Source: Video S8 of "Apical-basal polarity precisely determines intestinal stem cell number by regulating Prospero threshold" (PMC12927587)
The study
The authors use lineage tracing and ex vivo live imaging of Drosophila pupal midguts to test how apical-basal polarity proteins and the cell-fate factor Prospero (Pros) affect the divisions and fates of pupal intestinal stem cells (pISCs) and their progeny.

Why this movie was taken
It belongs to a set following successive divisions in the pISC lineage after RNAi knockdown of the polarity kinase aPKC with the progenitor driver esg-Gal4 (temperature-inducible). Myristoylated tdTomato (red) marks lineage cells; Pros:GFP (green) is Prospero tagged at its own gene. Left panel: both channels; right panel: green only. Female guts were dissected and filmed by confocal at 25°C, as z stacks with 2 µm steps, every 60 s. The clock runs from 00:00 to 00:59, read as h:min. Scale bar 10 µm.

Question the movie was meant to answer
When aPKC is knocked down, where is Pros:GFP before, during and after a division in this lineage, and how is it shared between the two daughters?

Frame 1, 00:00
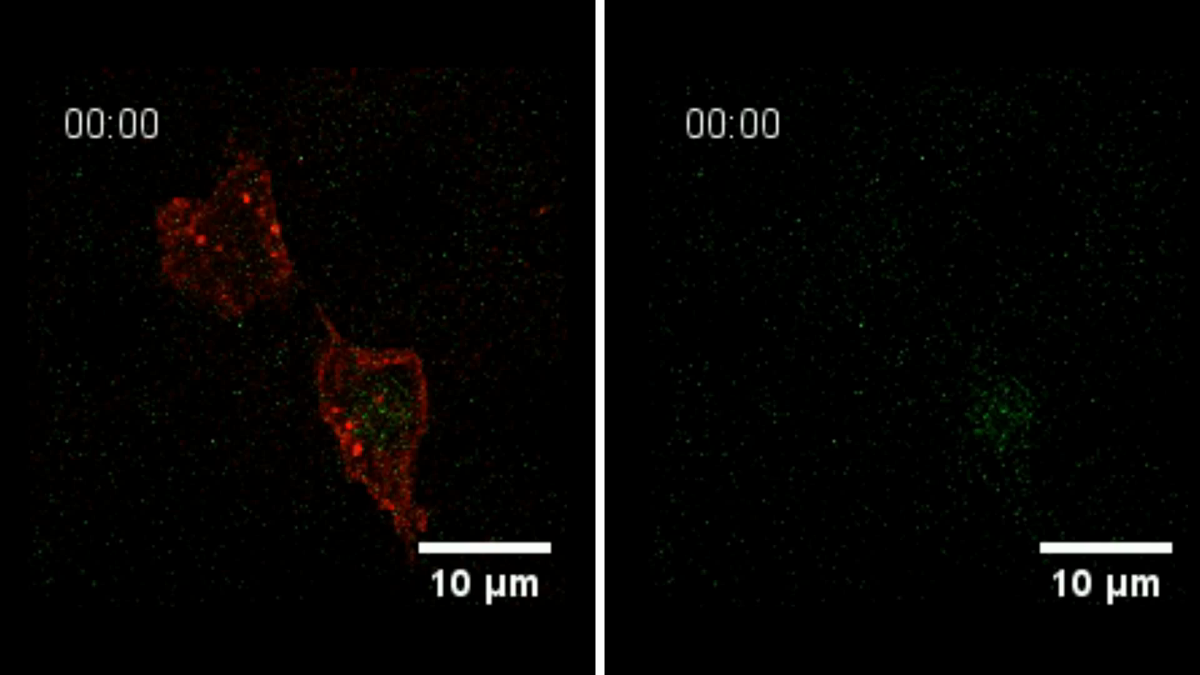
This is the pupal midgut epithelium, where stem cells settle how many intestinal stem cells the adult will carry. In normal guts, other work shows that a pISC divides asymmetrically into an apical daughter that keeps stem fate and a basal daughter that accumulates Prospero, a homeodomain transcription factor, and becomes an enteroendocrine mother cell. Each daughter then divides symmetrically. In neuroblasts, aPKC phosphorylates the adaptor Miranda and clears it from the cortex at prophase, and actomyosin then helps hold it, with Pros, in a basal crescent (PMC5783611); when aPKC is blocked before mitosis, Miranda stays all around the cortex (PMC6361133). Here aPKC is knocked down in progenitors, so the test is whether Pros still accumulates, whether it localizes to one side of the cortex at mitosis, and whether the daughters inherit it equally.

Two lineage cells lie close together, outlined by myristoylated tdTomato at the plasma membrane and on internal puncta that are probably endocytic or other vesicles. Only one holds a distinct Pros:GFP pool: a weak, rounded patch in the cell body, probably the nucleus, where Pros acts on transcription. That cell is angular, tapers at one end and sends a thin process toward its neighbour, so it has not rounded for mitosis and appears to be in interphase. The neighbour has no such patch. The pair could be sisters with unequal Pros, but no division has been seen, so their kinship and fates remain open.

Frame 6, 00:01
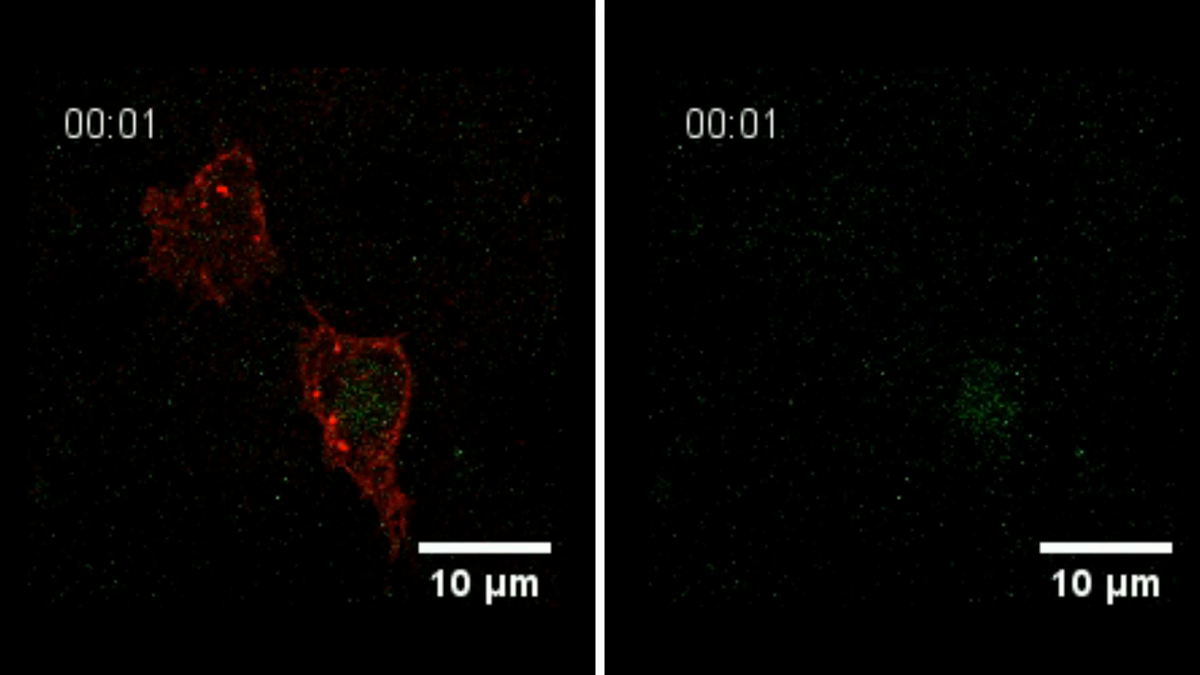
The Pros-positive cell stays in interphase over this minute, with Pros:GFP still confined to a rounded patch about 5 µm across. The patch now sits clearly within a region almost free of tdTomato membrane, which strengthens the reading that it is the nucleus. Pros shows no crescent at the cortex and no spread through the cytoplasm, as would be expected if the nuclear envelope is still intact. The neighbour still has no Pros above background.

The Pros-positive cell keeps its tapered tail and its thin process toward the neighbour, so mitotic rounding has not begun. Both cells shift together, which is tissue drift or gut movement rather than migration. Within them, the membrane puncta and fine edge protrusions are rearranged, probably by vesicle traffic and cortical actin turnover, although a slight change in focal plane could contribute.

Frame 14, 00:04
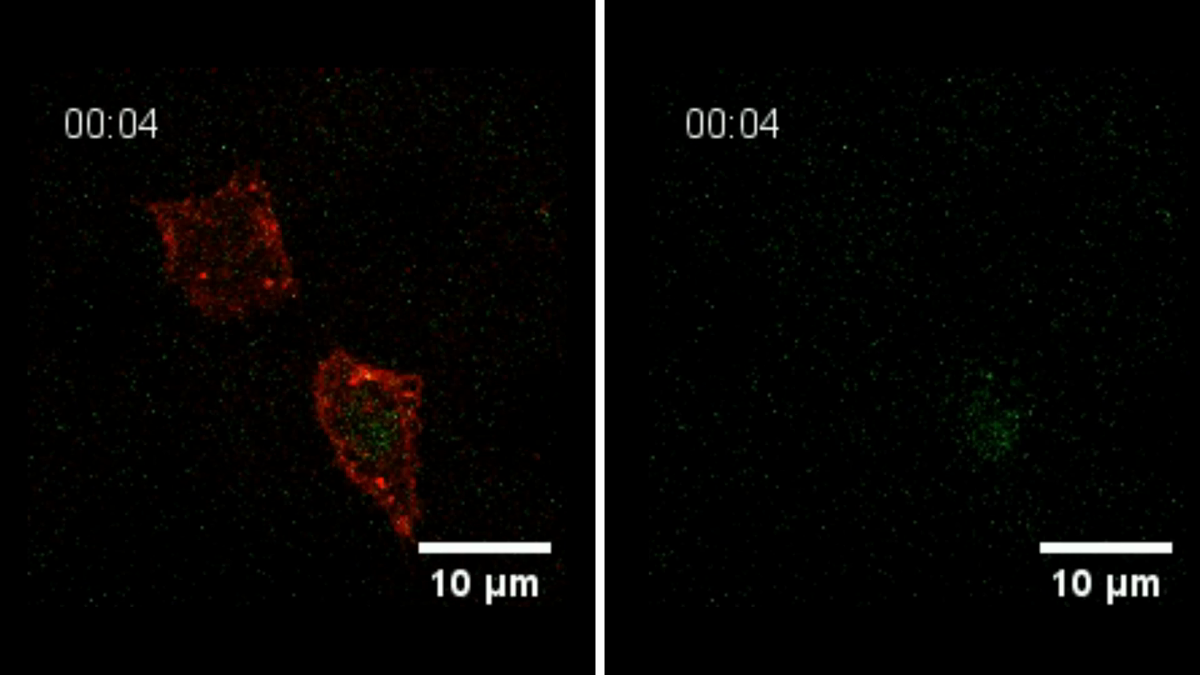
The Pros-positive cell is pulling in its extensions while its nucleus apparently stays intact. The thin process toward the neighbour is no longer visible, and the tapered tail is shorter, so the cell's greatest length falls from about 17 to 15.5 µm. Actomyosin contraction and loss of adhesion at the tips could do this. It would fit a cell preparing to round up for mitosis, but the cell remains angular and pointed, so ordinary protrusion turnover, or the tips leaving the focal plane, is equally possible.

tdTomato-rich membrane gathers at the end facing the neighbour, where vesicles have probably clustered or retracted membrane has folded up. Pros:GFP remains a rounded central patch without a cortical crescent. It looks slightly fainter, but at this noise level that does not show loss or release of Pros.

The neighbour still lacks detectable Pros and remains angular, with its vesicles redistributed, so neither cell has visibly entered mitosis.

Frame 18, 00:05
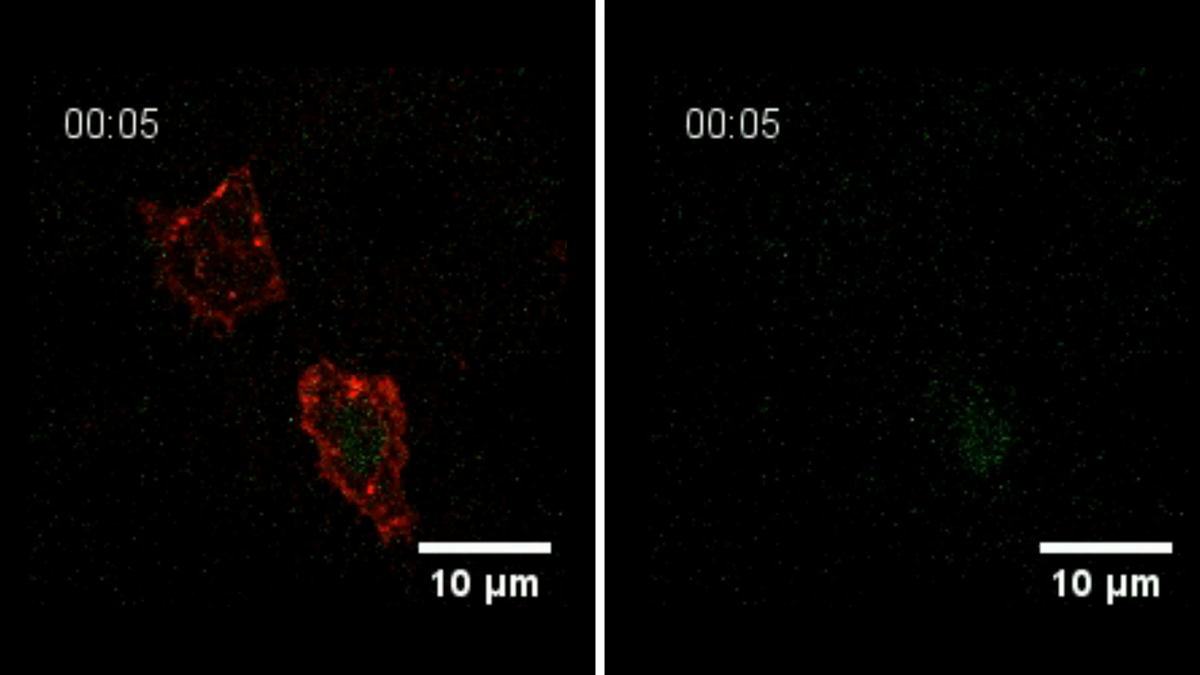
The Pros-positive cell is remodelling its surface without rounding any further. Its tail, pointed a minute ago, now ends in a blunt, ragged tip, and its outline has become lumpy, yet its long axis is about the same length. This weakens the idea of a steady retraction into mitosis and fits local actin-driven ruffling and protrusion turnover, although a small shift in focal plane could also thicken the edge. The tdTomato-rich membrane at the end facing the neighbour now forms several clumps, probably vesicles or folded membrane being redistributed.

Pros:GFP still fills the tdTomato-poor central region, now slightly elongated along the cell's axis, so the nucleus is probably intact. No Pros crescent marks the cortex, and the cell gives no sign of sharing Pros out yet.

The neighbour remains without detectable Pros. Its edges draw inward between pointed corners and it bears fine projections, as expected of an interphase cell anchored at its tips.

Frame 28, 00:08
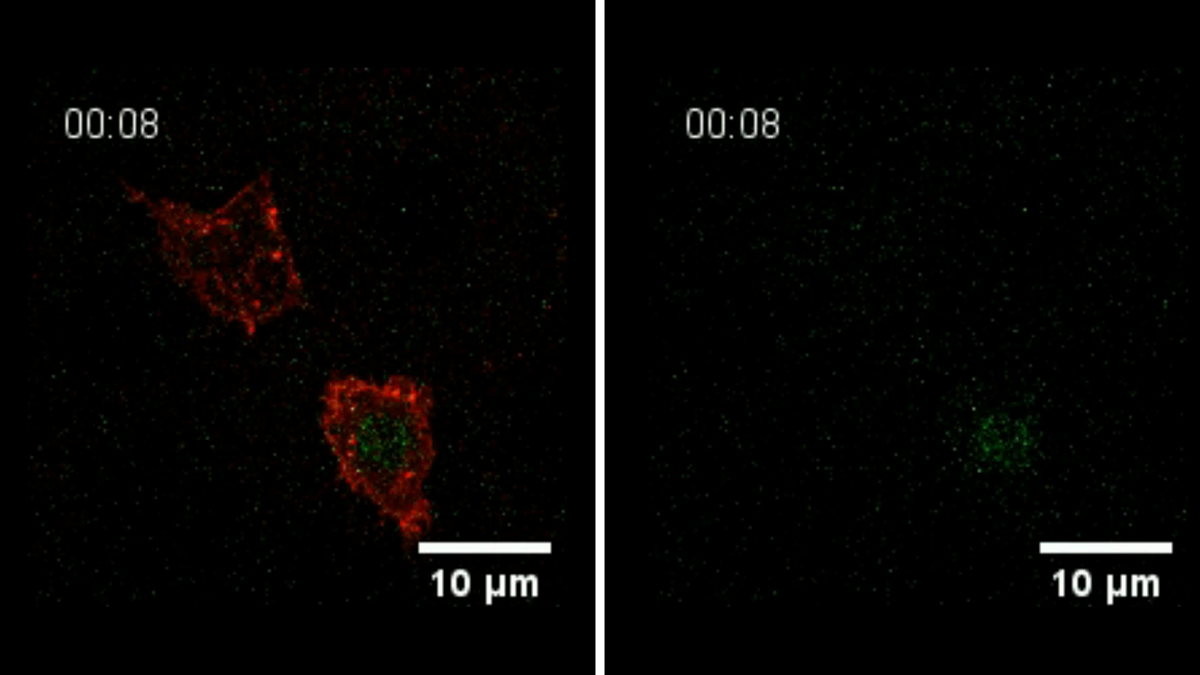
The Pros-positive cell is becoming more compact while its nucleus stays apparently intact. The body broadens slightly and the tail draws closer, shortening the cell by roughly 1 µm, while the end facing the neighbour flattens into a squared edge. Cortical tension probably drives this, and it could precede mitotic rounding, but the corners and blunt tail remain, so the cell still looks to be in interphase.

Pros:GFP now fills a rounder patch about 5 µm across, surrounded by tdTomato-labelled membrane and puncta. The earlier elongation was therefore transient, probably from nuclear deformation or rotation, or a different optical section. The patch looks crisper, but the minute-to-minute noise is too large to claim Pros has risen. No cortical crescent has formed, so how aPKC loss affects Pros partitioning is still untested.

The neighbour, still without detectable Pros, extends a thin process from its far corner and holds a short spike toward the Pros-positive cell's side, consistent with active interphase protrusion rather than mitotic entry.

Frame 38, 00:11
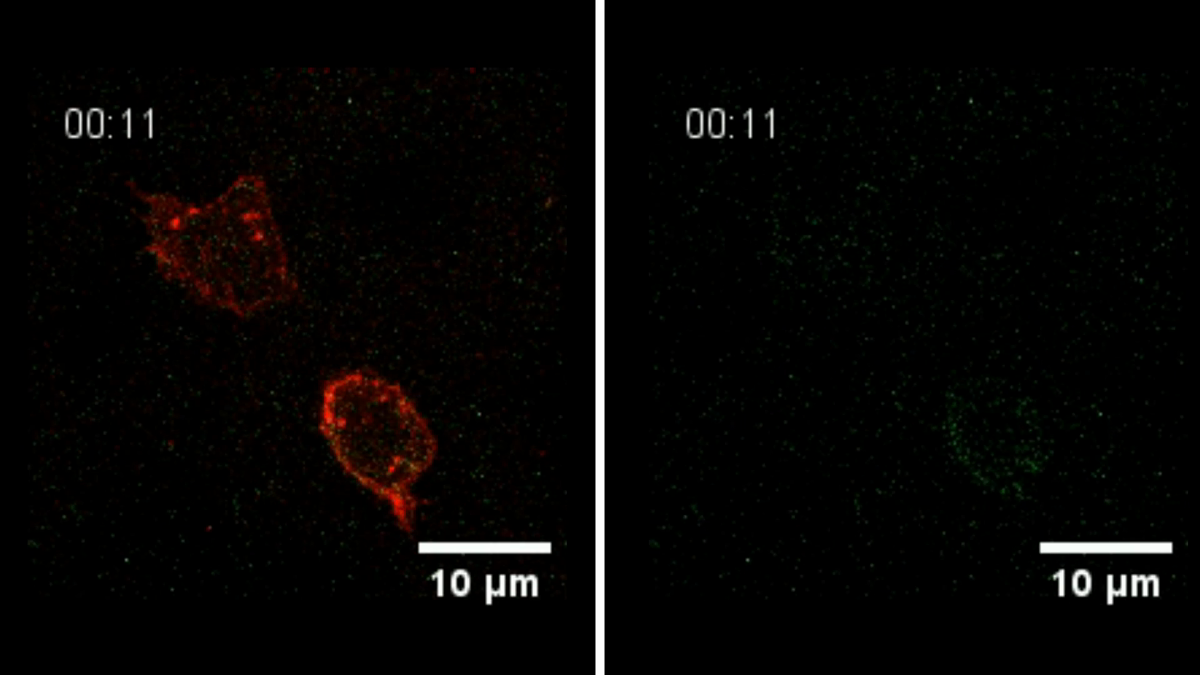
The Pros-positive cell has entered mitosis, and Pros has left its nucleus for the cortex. Within three minutes the corners and ruffles give way to a smooth oval with a brighter tdTomato edge, as expected when cortical tension and pressure round the cell; a tapered tail still remains. Pros:GFP first loosens from its central patch, then spreads through the cell body, and now forms a faint ring along the membrane. The nuclear envelope has probably become permeable, letting an adaptor such as Miranda tether Pros to the cortex. Tracer bleed-through is unlikely, since this membrane showed no such ring before.

The ring runs around most of the outline without a clear crescent. That fits loss of aPKC's exclusion of Pros from the apical cortex, but a crescent viewed end-on could also look like a ring. The 00:04 retraction was therefore probably preparation for mitosis after all, despite my doubts at 00:05. The neighbour stays angular, in apparent interphase.

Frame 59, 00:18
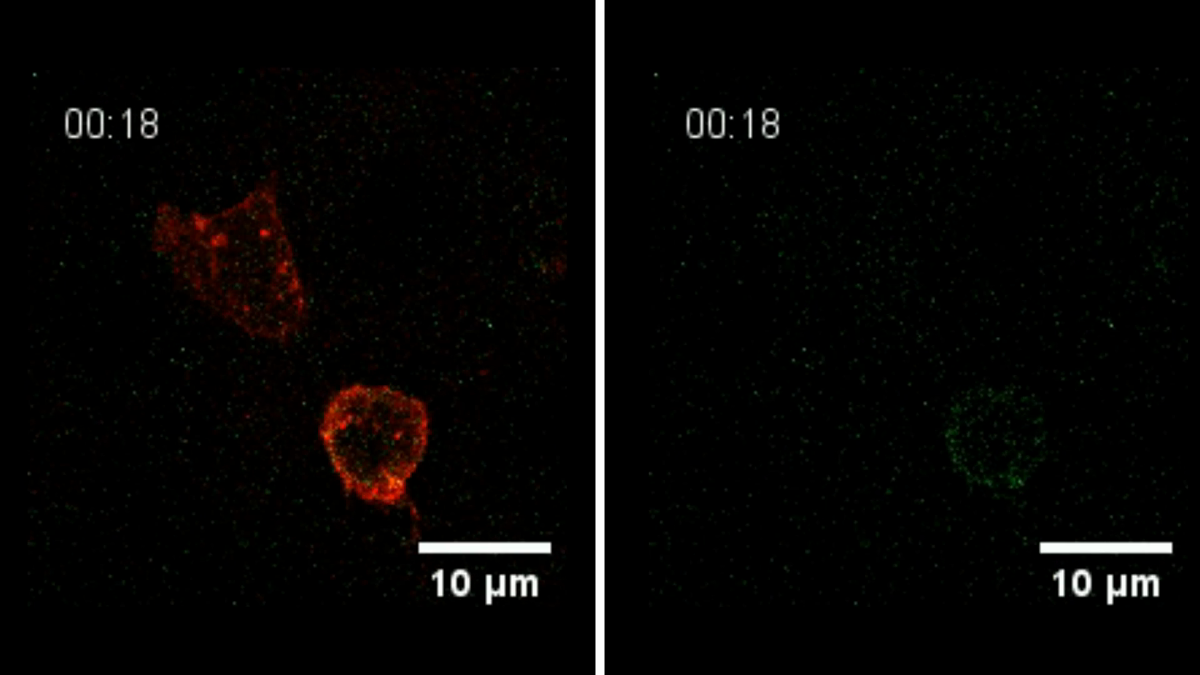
The Pros-positive cell completes mitotic rounding and stays rounded, probably in prometaphase or metaphase, though no chromosome marker confirms the stage. Its body goes from an oval to a nearly round shape about 7.5 µm across, and its tail thins to a thread, probably a retraction fibre that preserves an old attachment.

The surface is not quiet: a small bulge forms on one flank at 00:13-00:14 and subsides, a larger one rises on the opposite flank at 00:15-00:16 and is gone by 00:18, when tdTomato-rich membrane has thickened near the thread. These are probably blebs, where pressure pushes out a locally weak cortex before actomyosin pulls it back.

Pros:GFP remains a faint cortical ring throughout, with some speckle inside and a centre at about a third of the ring's strength. Its slight enrichment near the thread coincides with the thickened membrane, so it need not be a crescent. The ring's persistence as the cell changes shape supports unpolarized Pros, although a crescent seen end-on remains possible. No elongation or furrow yet shows the division axis. The neighbour remains angular and without detectable Pros.

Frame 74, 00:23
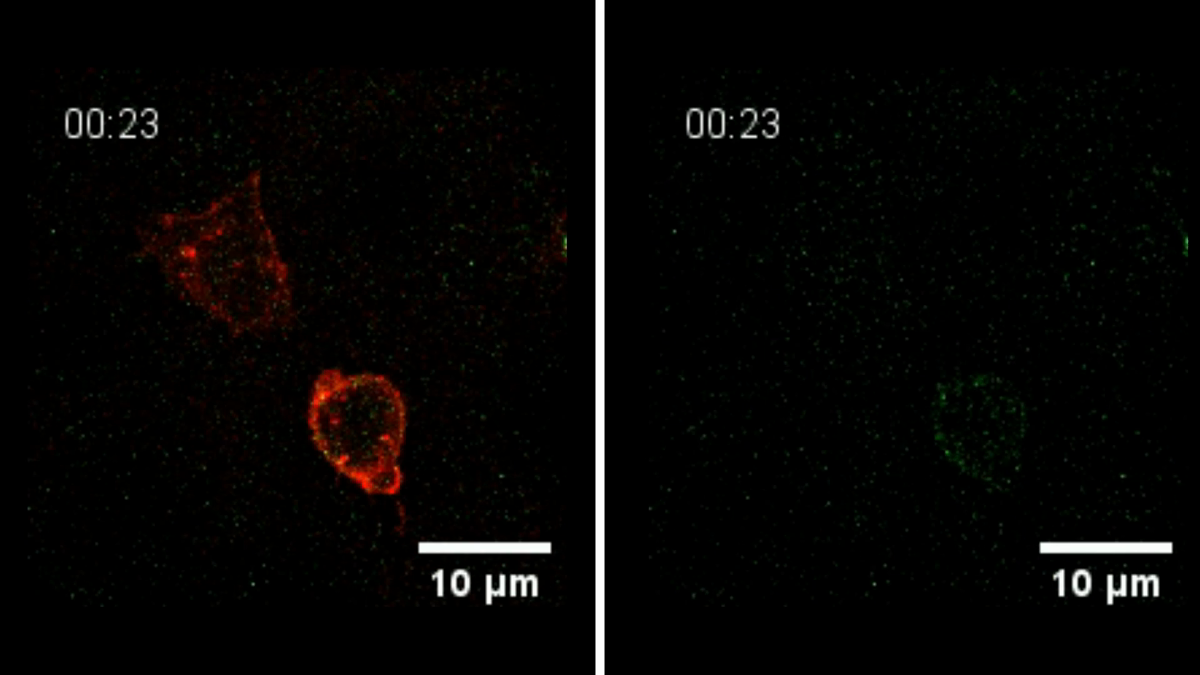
The Pros-positive cell stays in mitosis without cleaving, and its blebbing now concentrates at two opposite ends. A bleb swells beside the retraction fibre at 00:20 and subsides within a minute as another rises on the side facing the neighbour. That one is largest around 00:21-00:22 and is flattening by 00:23, when a new small bleb forms at the fibre end. Cortical tension is probably forcing cytoplasm out where the membrane-cortex link is weak.

The body also becomes slightly oval along this axis, about 7 µm wide. Polar blebs can release pressure at anaphase in other cells, so this could foreshadow the division axis, but without a furrow or chromosome marker it remains a guess.

Pros:GFP persists as a faint, speckled ring, less distinct by 00:23, with no stable crescent. The tdTomato-rich bleb at 00:21 carries little Pros, which suggests Pros is held at the cortex rather than in the membrane, and argues further against bleed-through. The neighbour remains angular and Pros-negative.

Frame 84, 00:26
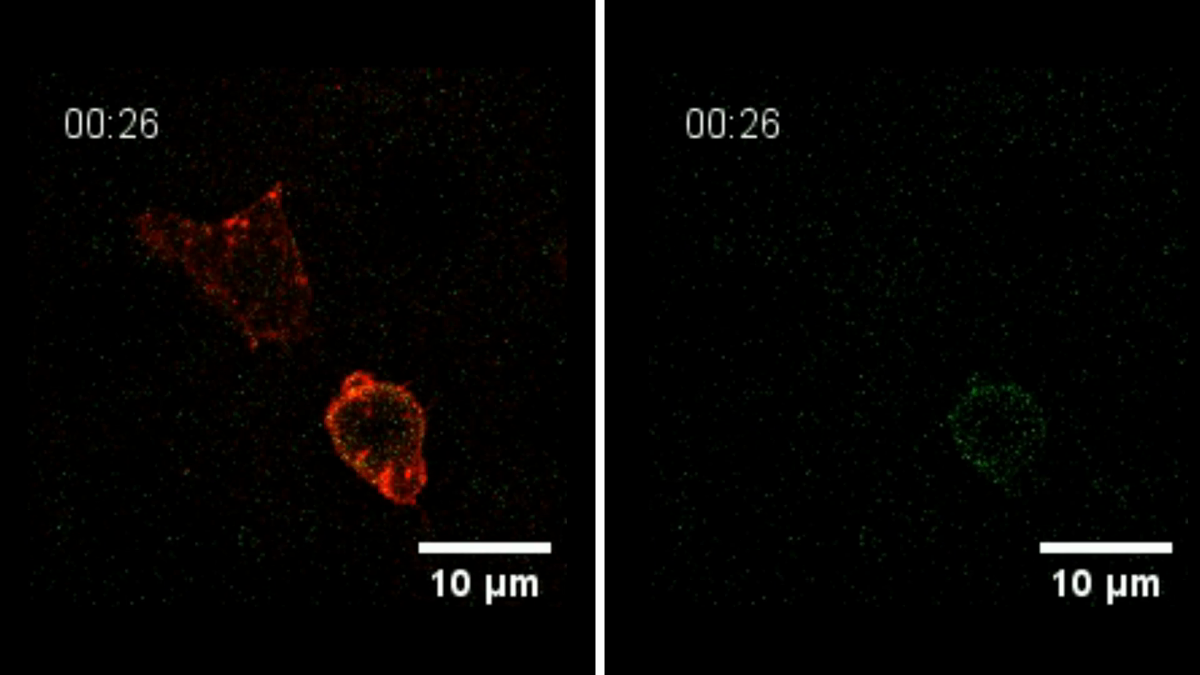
The Pros-positive cell is still held in mitosis, about 15 minutes after it began to round, with its surface cycling between blebbing and recovery at the same two ends. The bleb beside the retraction fibre and the one facing the neighbour both flatten by 00:24, leaving a nearly round body. The neighbour-facing bleb is back at 00:25, and by 00:26 the fibre end has swollen into a larger bulge containing tdTomato-rich membrane. Their return to the same places suggests persistently weak membrane-cortex attachment there, perhaps with extra membrane left from the retracted tail.

My 00:23 suggestion of anaphase pressure release now looks weaker: the oval shape was transient, and repeated blebbing has led to no furrow. Prometaphase or metaphase is more likely.

Pros:GFP still rings the cell body, clearer again at 00:26, with little in the blebs and a dim centre. No crescent persists, which continues to favour unpolarized Pros before division. The neighbour remains angular and without detectable Pros.

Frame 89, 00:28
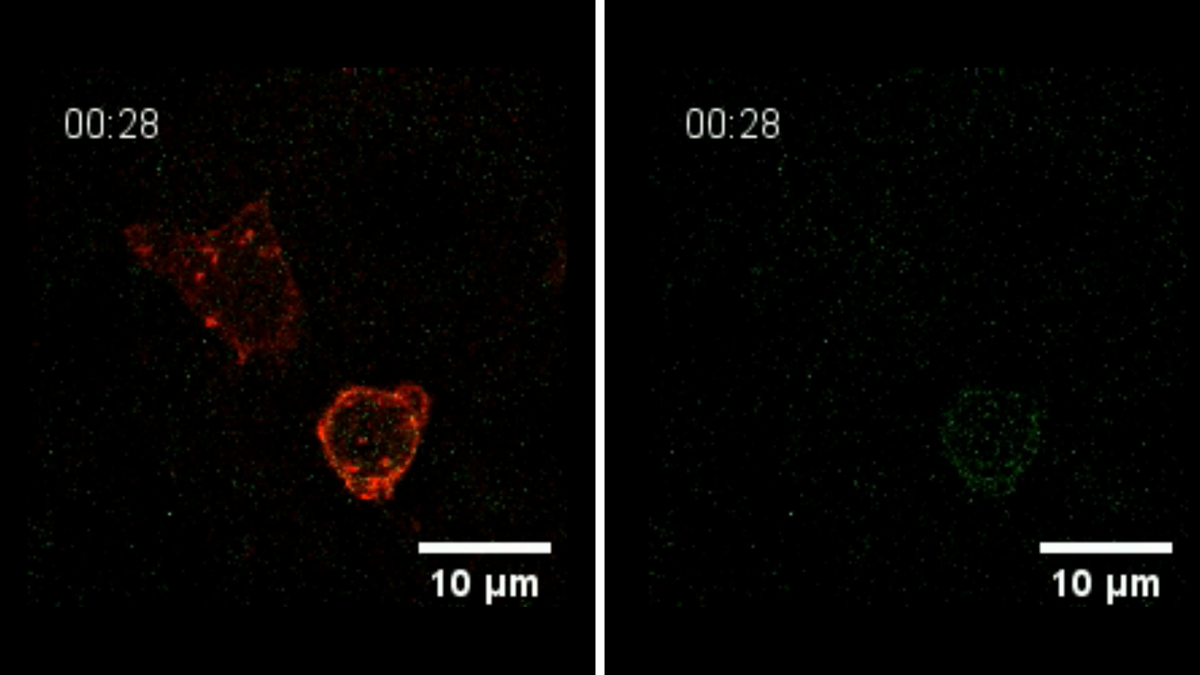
The Pros-positive cell is still in mitosis without cleaving, and its weak spot has moved. The bulge beside the retraction fibre collapses by 00:27 into a dense cap of tdTomato-labelled membrane, then loosens into small folds by 00:28. This is what would be expected if actomyosin reassembled under a bleb and pulled it back, leaving surplus membrane crumpled. The neighbour-facing bleb shrinks and is gone by 00:28, when a new one stands out on the adjacent flank, away from the fibre. My 00:26 idea of two fixed weak ends therefore no longer holds: weakness in the cortex, or in its attachment to the membrane, also arises elsewhere, so the blebs are a poor guide to the division axis.

Pros:GFP remains a faint cortical ring around the nearly round body, with speckle inside and little in the new bleb. No crescent appears, still favouring unpolarized Pros. The neighbour stays angular and without detectable Pros, while its membrane puncta redistribute.

